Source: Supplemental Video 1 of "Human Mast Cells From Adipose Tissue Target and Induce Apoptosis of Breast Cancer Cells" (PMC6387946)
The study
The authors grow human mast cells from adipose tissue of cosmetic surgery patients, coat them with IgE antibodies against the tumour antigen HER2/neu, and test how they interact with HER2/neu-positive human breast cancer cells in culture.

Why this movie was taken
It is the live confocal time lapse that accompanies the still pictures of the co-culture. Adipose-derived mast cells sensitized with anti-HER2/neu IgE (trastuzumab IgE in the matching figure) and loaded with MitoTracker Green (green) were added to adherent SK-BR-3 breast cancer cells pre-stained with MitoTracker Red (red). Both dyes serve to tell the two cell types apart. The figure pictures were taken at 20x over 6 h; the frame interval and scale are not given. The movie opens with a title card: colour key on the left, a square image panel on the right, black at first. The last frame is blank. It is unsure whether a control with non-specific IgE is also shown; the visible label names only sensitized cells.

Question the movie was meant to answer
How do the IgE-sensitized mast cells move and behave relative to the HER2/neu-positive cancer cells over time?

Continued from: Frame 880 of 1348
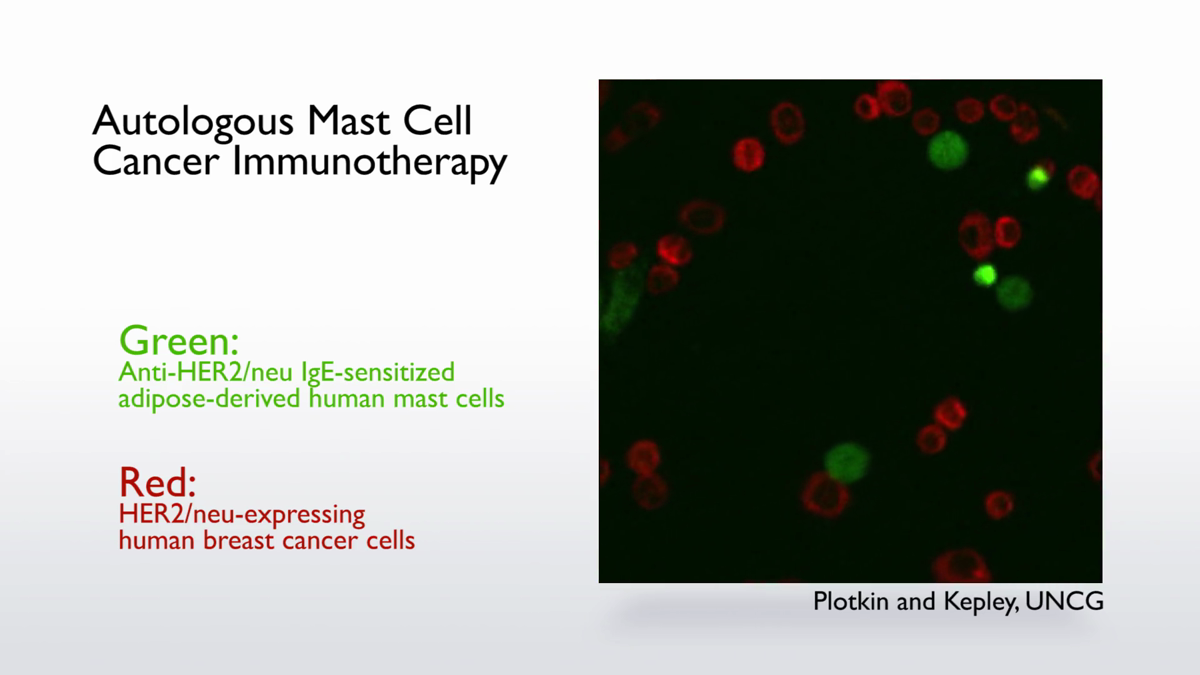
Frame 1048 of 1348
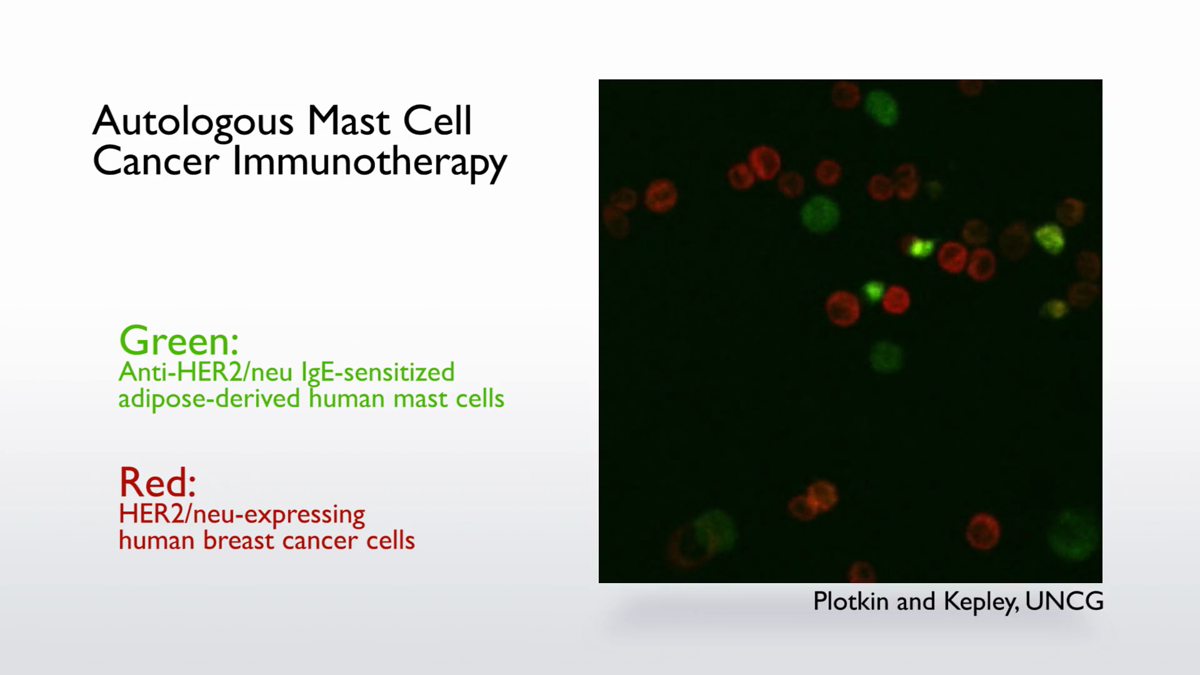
A small mast cell now squeezes between two SK-BR-3 cells and comes out on their far side, which favours active crawling. It first shifts along the larger partner's edge, then becomes narrow and elongated in the gap, emerges rounder and stays near the smaller partner. Such shape change would need actin-driven deformation; IgE binding to HER2 may supply grip, but ordinary adhesion could too. The members of the pair round up and part as it passes, perhaps pushed, perhaps losing adhesion as they round. A one-image rise in MitoTracker Red early here matches the one in the earlier passes, so this is a closer replay of the first-pass crossing, not independent evidence.

A second bright mast cell stays against a small MitoTracker Red body, which ends on its opposite side, while the mast cell stretches toward a neighbouring cancer pair. That body could be a small cancer cell or fragment.

The crossed partners keep their mitochondrial label, so contact has not visibly killed them. Elsewhere another cancer cell divides: it splits into two ragged halves that round into a lasting pair, with no mast cell touching it. The large mast cell keeps its earlier cancer cell contact.

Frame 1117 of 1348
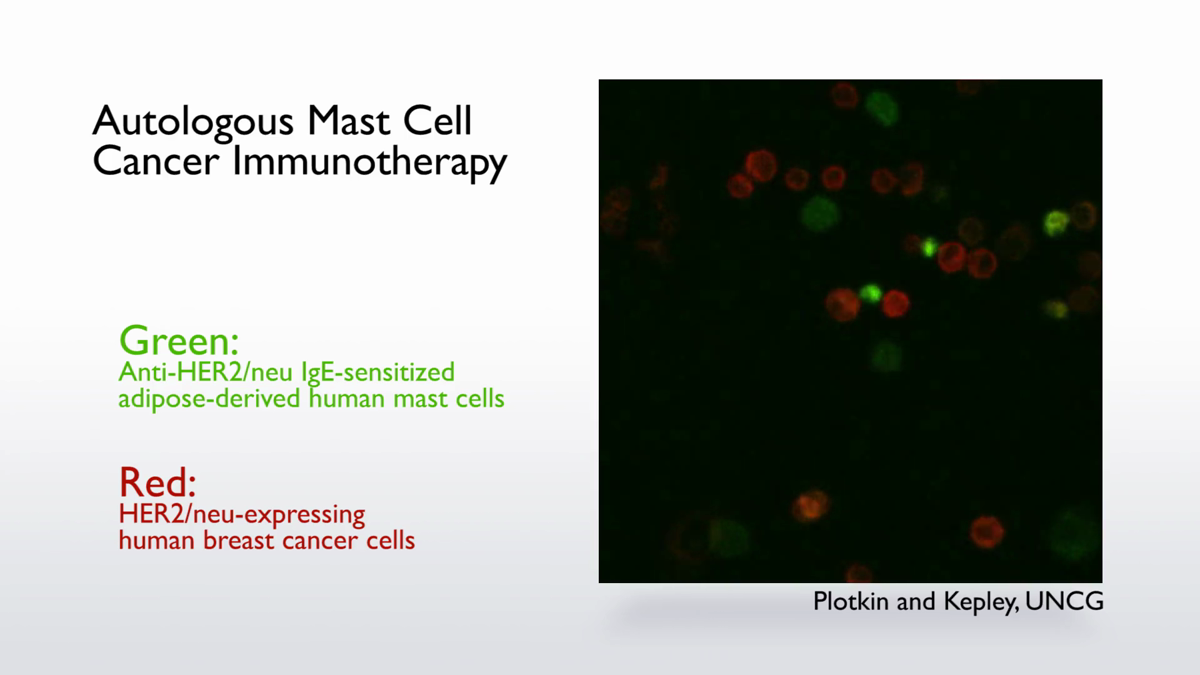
One SK-BR-3 cell now divides, away from any visible mast cell contact. It is rounded, with MitoTracker Red around an unlabelled bar that suggests a metaphase plate; it then pinches at its middle and separates into two halves that move apart, dim and become ragged just as the sequence fades. Two other cancer cells in this movie went through the same ragged stage and then formed round daughters, so division is the better reading than apoptosis or rupture. A failed division cannot be excluded, since these daughters are not followed further. This replays the late first-pass division.

The mast cell that squeezed through the gap stays between its two partners. The larger partner's ring fills in unevenly, fitting stress, mitochondrial rearrangement or entry into mitosis, but it does not break. The other bright mast cell retracts into a small, compact body touching the nearby cancer pair, either by withdrawing an extension or by shrinking.

Elsewhere, two cancer cells slide over each other until their rings overlap, so crowding or cell-in-cell entry can also produce filled label.

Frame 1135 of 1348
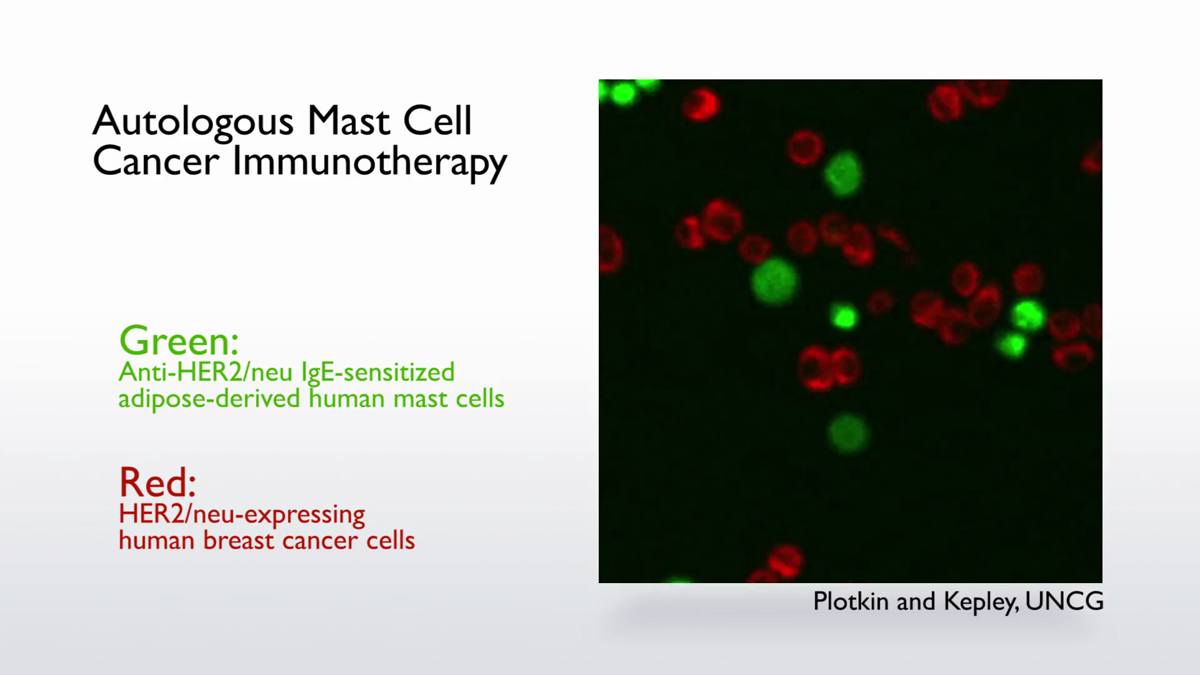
The co-culture is back at its early state, in a replay of the field just seen, so anything that follows is not an independent repeat. The preceding loss of both labels was only a fade-out, which leaves the fate of the contacts and rounded cancer cells unresolved.

As the field returns, several mast cells join it almost at once. A lone small mast cell beside a cancer cell chain is already present; then a second bright one appears beside it, another near the cancer pair, and a large pale one beyond that pair. Cells entering the focal plane together fit settling from suspension better than directed crawling. The small mast cell that crossed open space to this pair in the previous pass is not yet in view.

The SK-BR-3 partners start tightly apposed, their rings overlapping, with the nearest mast cell still apart from them.

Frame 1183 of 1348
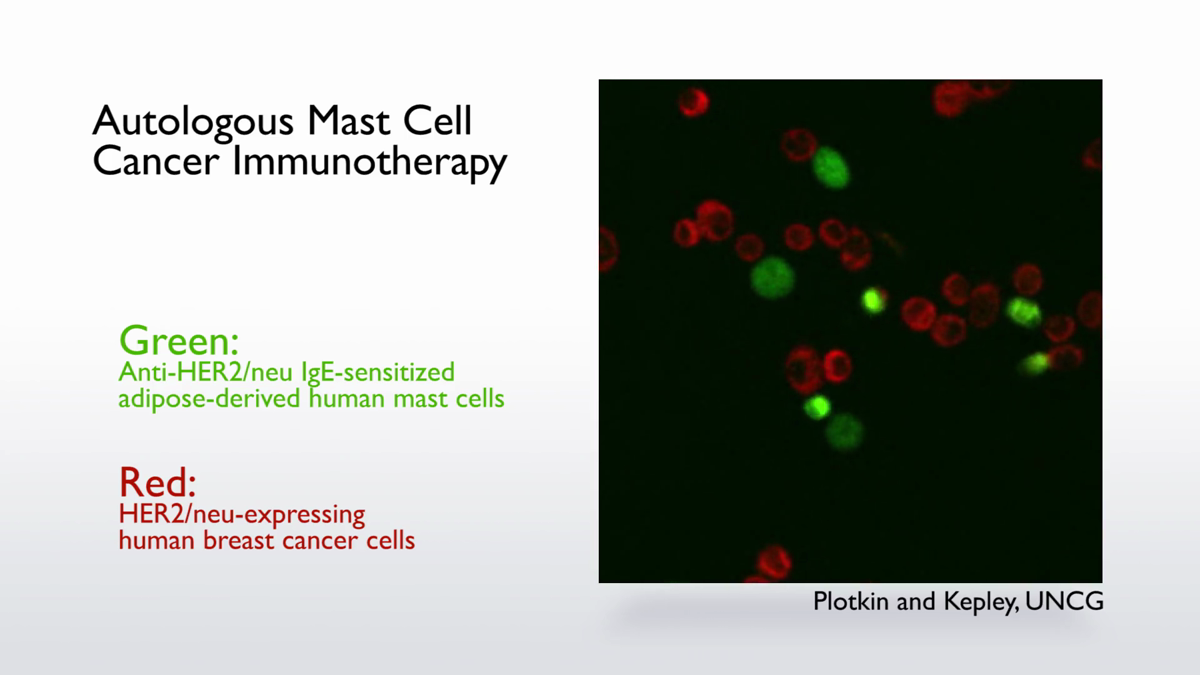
One small mast cell makes its own contact with a compact SK-BR-3 cell or fragment, then another comes in from open space and stops against the cancer cell pair. The first closes a short gap early and stays pressed to its target, which becomes partly covered, consistent with overlap or uptake. The second enters well away from the pair, crosses within a few image steps, then barely moves once it reaches the larger partner; it is the traveller of the earlier passes, seen arriving again. Its fast transit suggests carriage by the medium, with capture by adhesion; HER2-IgE binding could supply the hold.

The pair loosens from overlapping to abutting, and its larger member begins to contract, before this arrival. The cancer cells therefore start to part and round up without contact from that mast cell.

Elsewhere, a large mast cell becomes oval beside a cancer cell, while a smaller one elongates and fades against another, perhaps spreading or losing integrity. No cancer cell clearly breaks apart.

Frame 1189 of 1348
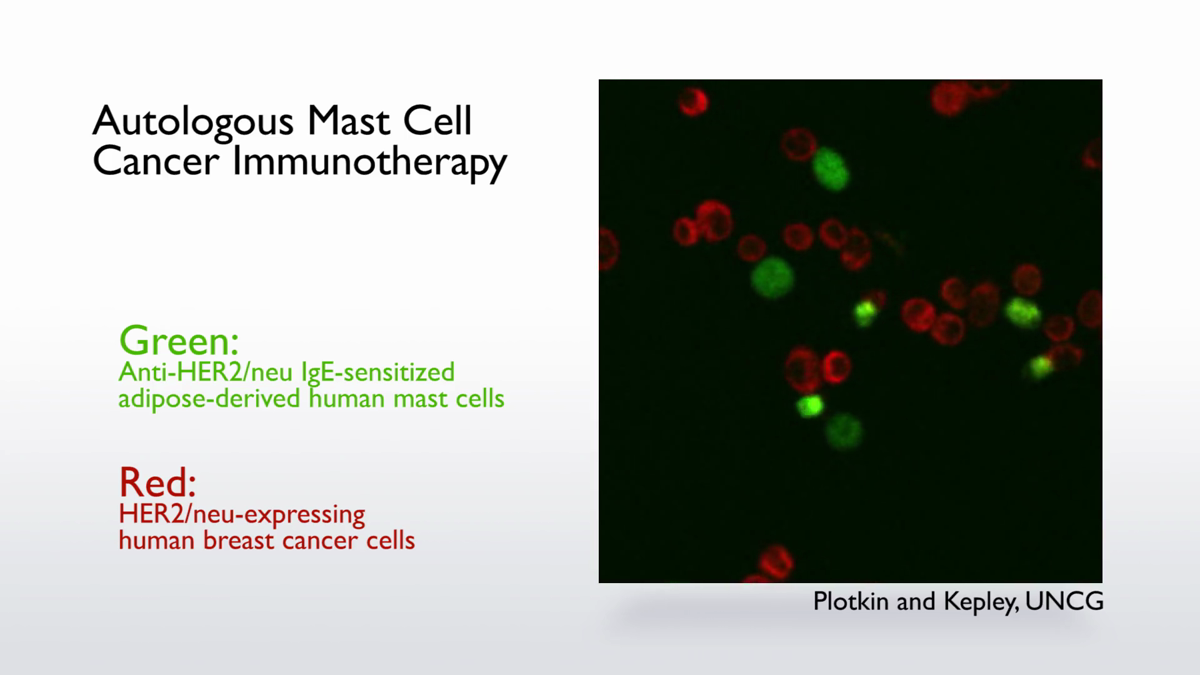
The small mast cell that partly covered the compact SK-BR-3 cell or fragment now slides toward its edge without letting go, and the MitoTracker Red body is exposed again beside it. I had left uptake open, but this re-emergence makes overlap the better explanation. Most of the shift comes early; the mast cell then keeps contact while its MitoTracker Green label changes from a smooth disc to two bright lobes, probably through mitochondrial rearrangement as the cell deforms, though rotation or a change of focal plane could look similar.

The newly arrived mast cell shifts slightly along the larger partner's edge while staying against it, so adhesion holds it without fixing it in place, as crawling on a gripping surface would. HER2-IgE bonds could provide that grip.

The large mast cells and most cancer cells keep their positions, as attached cells would even in moving medium, so this does not exclude flow. A brief field-wide rise in MitoTracker Red reverses within an image and is not a mitochondrial response; it falls at the same point as in the earlier passes, so all four show one recording. No cancer cell breaks apart.

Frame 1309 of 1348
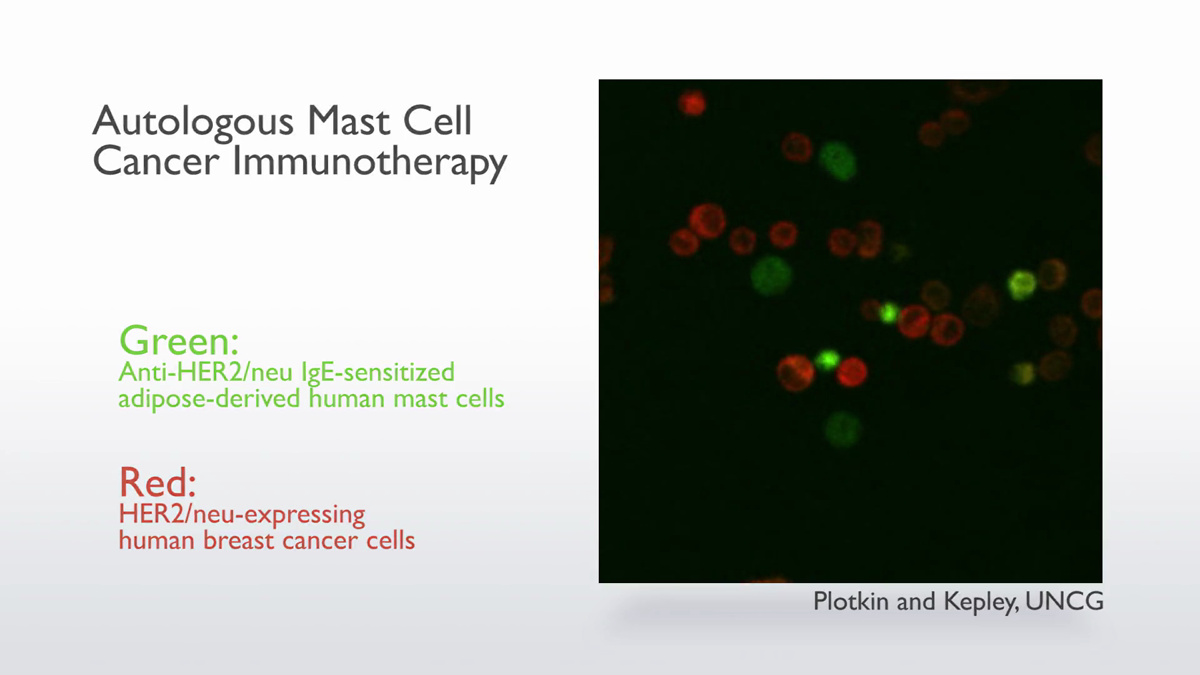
The small mast cell repeats the passage between its two SK-BR-3 partners, and the order of steps shows how: it slides along the larger partner to the junction, stretches inside it from nearly round to about twice as long as wide, then comes out round again on the far side. Such deformation fits actin-driven crawling. The larger partner rounds up and contracts before the mast cell enters, so the junction may already be weakening; the partners then separate while the mast cell is between them and stay apart with it lodged in the gap, so it may also be prying them apart. Both keep their MitoTracker Red label.

The other small mast cell never releases the compact red-labelled body, which shifts around it to the opposite side; it then extends to the neighbouring cancer pair and touches both. HER2-IgE binding could support this serial contact, as could general adhesion.

A cancer cell with filled-in label, untouched by visible mast cells, splits early into two bodies that look ragged, then become round, ringed neighbours, as division would produce. This replay adds no independent evidence and shows no killing.

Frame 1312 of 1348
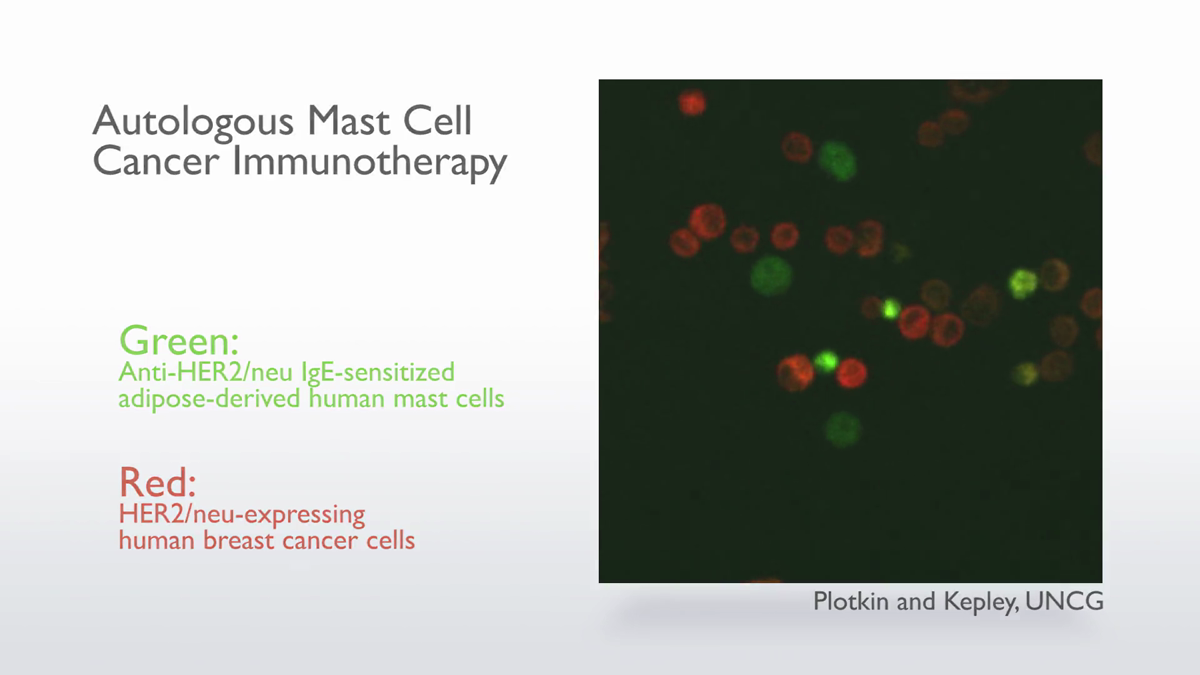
The contacts hold as the sequence ends: over these few frames no mast cell clearly lets go of a target or gains one. The mast cell that crossed the gap still sits at the junction between its two separated SK-BR-3 partners, and the other small one stays wedged between the compact red-labelled body and the cancer cell pair, with only slight shifts. Such bridging needs grip on two surfaces at once, which HER2-IgE bonds could supply, though general adhesion would look the same.

Both crossed partners keep their MitoTracker Red, the larger one unevenly, so they are still intact at this last clear view. That does not rule out later death, because mast cell mediators such as TNF can take many hours to kill. The slight paling across the whole field is the start of the video's fade-out, not dye loss.

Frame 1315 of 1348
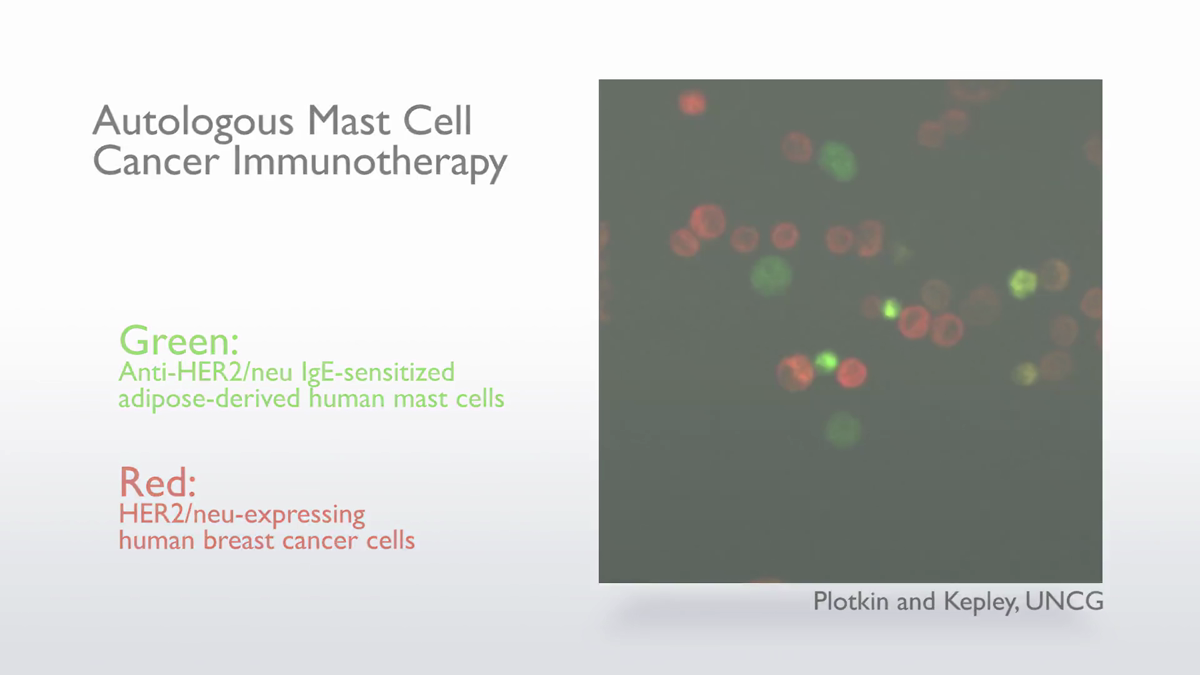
The co-culture does not visibly change over these few frames: both small mast cells keep their places against their SK-BR-3 partners, and no cancer cell rounds, divides or breaks. The paling of both MitoTracker labels and the background together is the video's fade-out, so it says nothing about mitochondrial health.

One detail of the held contact is worth adding. In the larger of the two separated partners, the MitoTracker Red is densest on the side facing the lodged mast cell, and the far side is thinner. Its mitochondria may have gathered toward the contact, been displaced as the cell deformed, or been rearranged as it rounded, though this could be a coincidence of the view. The smaller partner is labelled more evenly, so contact does not produce the same arrangement in every target. The movie therefore leaves these mast cells lying against intact cancer cells, with HER2-IgE specificity and killing both unproven.

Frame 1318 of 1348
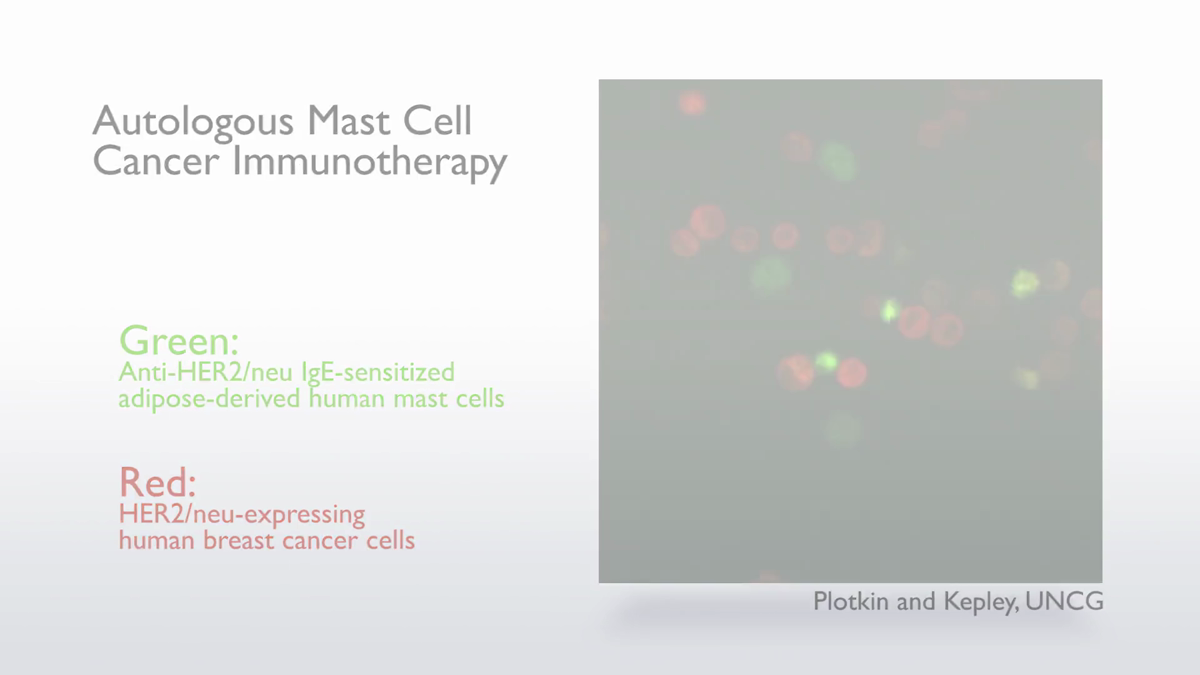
The co-culture shows no visible biological change here: both small mast cells keep their places beside their SK-BR-3 partners, and no cancer cell moves, divides or breaks. Both MitoTracker signals and the background pale together as the video fades out, so the apparent loss of the weakest cells is not death or dye leakage.

The final arrangement also shows that the mast cells did not all engage. The two small, intensely labelled ones sit against targets, and two further cells with mixed label, probably mast cells, lie close beside dimly labelled cancer cells. A large, pale, round one near the separated pair touches no labelled cancer cell, although all were sensitized with the same IgE. Differences in FcεRI level, motility or health could explain this, as could chance distance from a target. The view shows close, lasting apposition, not the bonds that hold it.

